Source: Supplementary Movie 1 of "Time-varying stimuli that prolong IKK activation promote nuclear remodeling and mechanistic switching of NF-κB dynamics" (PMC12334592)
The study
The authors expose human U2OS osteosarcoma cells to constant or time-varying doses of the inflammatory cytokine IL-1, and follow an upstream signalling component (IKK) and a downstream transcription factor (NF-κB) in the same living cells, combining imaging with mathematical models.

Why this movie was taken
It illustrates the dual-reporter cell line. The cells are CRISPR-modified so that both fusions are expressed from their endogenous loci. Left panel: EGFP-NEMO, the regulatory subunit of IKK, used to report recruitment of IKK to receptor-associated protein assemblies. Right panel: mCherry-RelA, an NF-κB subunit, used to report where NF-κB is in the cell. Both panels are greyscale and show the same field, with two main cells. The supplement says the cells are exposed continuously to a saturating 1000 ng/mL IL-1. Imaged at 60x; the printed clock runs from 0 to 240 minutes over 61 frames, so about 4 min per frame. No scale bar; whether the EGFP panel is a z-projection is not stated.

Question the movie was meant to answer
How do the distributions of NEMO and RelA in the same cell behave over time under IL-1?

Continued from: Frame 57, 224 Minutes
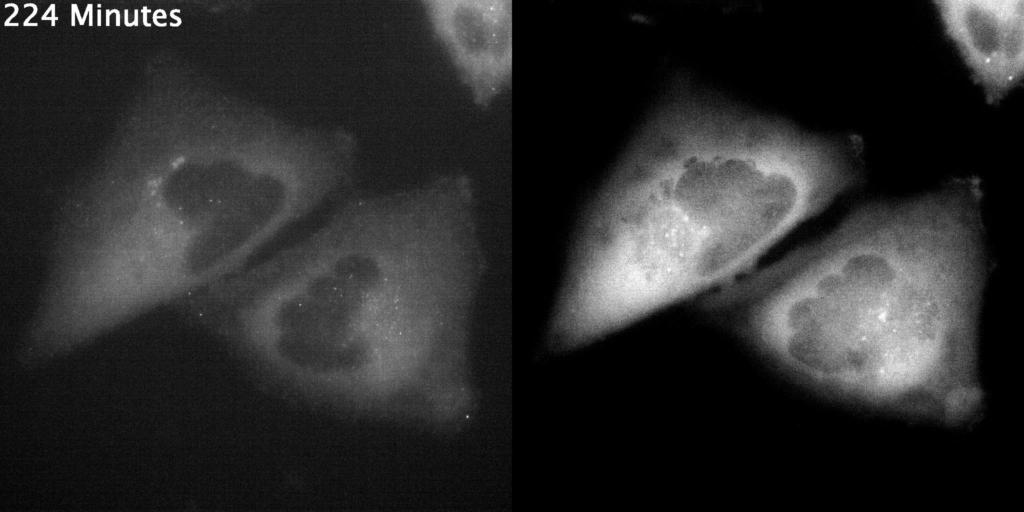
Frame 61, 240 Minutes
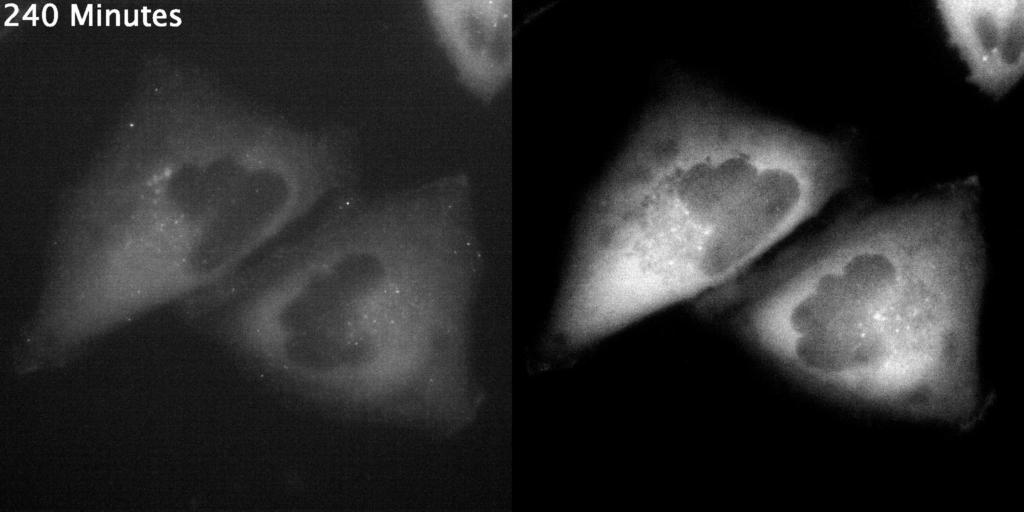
The relay is settling back toward rest, with export still slowly ahead of import. RelA thins a little further in both nuclei, most clearly in the lower one, whose lobes are darker and more evenly outlined by 240, while the juxtanuclear cytoplasm stays bright. The nuclei are now about as dark as at clock 0, but the cytoplasm around them is dimmer, so the nuclear share stays higher, clearly in the upper cell and less surely in the lower. A low level of RelA cycling, perhaps sustained by residual IKK activity, is possible, though out-of-focus light also contributes.

NEMO forms no second wave. Its remaining spots gather mainly beside each nucleus, and specks in the RelA channel occupy similar regions, so most are probably vesicles like those at baseline. The upper cell's NEMO patches at the nuclear rim persist without RelA re-entry. Isolated peripheral specks come and go, too few to indicate renewed recruitment.

In both main cells, continuous IL-1 has thus produced one pulse of IKK assembly followed by one longer, delayed pulse of nuclear RelA. Desensitisation upstream plus IκBα feedback would explain this, but neither is imaged here. The upper-right neighbour, still RelA-poor in its nucleus, shows that puncta alone do not guarantee entry.

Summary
NEMO brings IKK to ubiquitin chains on IL-1 receptor complexes. In the known pathway, active IKK then triggers IκB destruction, freeing RelA to enter the nucleus. At clock 0, NEMO was mostly diffuse and RelA cytoplasmic; the few juxtanuclear NEMO-channel spots were probably vesicles. Puncta appeared at about 20 minutes and were dense by 24, so effective IL-1 exposure probably began shortly before 20. RelA entry was visible by 32. By 48 RelA exceeded the surrounding cytoplasm in both nuclei, about 1.5-fold in the lower cell and 1.3-fold in the upper, and both were strongly RelA-rich by 56 to 64.

NEMO puncta dimmed from about 48, fell in number from about 72, were roughly halved by 96 while RelA stayed nuclear, and were few by 192. Nuclear RelA began to decline after about 100 and its export was clear from 144. The upper and then the lower nucleus became darker than the thick cytoplasm beside them by about 184 to 192 and 200 to 208. At 240 RelA was mostly cytoplasmic. Receptor-level desensitisation and chain removal probably ended recruitment, while resynthesised IκBα probably exported RelA; neither was imaged.

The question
In both main cells, NEMO forms one early, transient wave of puncta, and RelA follows with one delayed, longer nuclear pulse. Frame 24 shows puncta with RelA still excluded, 64 shows puncta with nuclear RelA, 96 shows RelA still fully nuclear as puncta have halved, and 160 to 240 show RelA leaving without a second NEMO wave. In the paper's pulse movies, at a lower dose, most induced puncta are gone within about half an hour of their peak, so sustained saturating IL-1 probably prolongs recruitment but does not maintain it.

The movie answers clearly for order and overall shape, and only partly for quantity. RelA frames repeat in pairs throughout, so its timing is known only to 8 minutes; nuclear saturation hides the peak, and two cells cannot establish how puncta number relates to RelA. Puncta report recruitment, not IKK activity, and the movie does not show that one causes the other.

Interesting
1. The upper-right neighbour forms many NEMO puncta (24, 64), yet its nucleus stays RelA-poor through 240. Recruitment may not have produced enough IKK activity or IκB loss, perhaps because the cell was stressed; its edge bears buds from clock 0. The observation is fairly secure, although the cell is cut off by the field edge; the cause is uncertain. Staining for phospho-IKK and IκBα after imaging would locate the block.

2. The upper cell fills later by up to 8 minutes, reverses its gradient about 10 to 20 minutes earlier, and peaks at about 220 puncta against about 300. Total IKK recruitment may set how long RelA stays nuclear. Confidence is low, because the differences are small and there are two cells. Correlating integrated puncta signal with nuclear duration across many cells, and adding an IKK inhibitor mid-pulse, would test it.

3. A NEMO-rich arc appears at the upper nucleus's rim at 208, breaks into patches overlapping RelA-poor pockets, and persists to 240 without RelA re-entry. NEMO may be binding a ubiquitin-marked vacuole or aggregate rather than receptors. Its appearance is secure and the overlap moderate; its identity is a guess. Labelling ubiquitin, p62 and lysosomes would identify it.

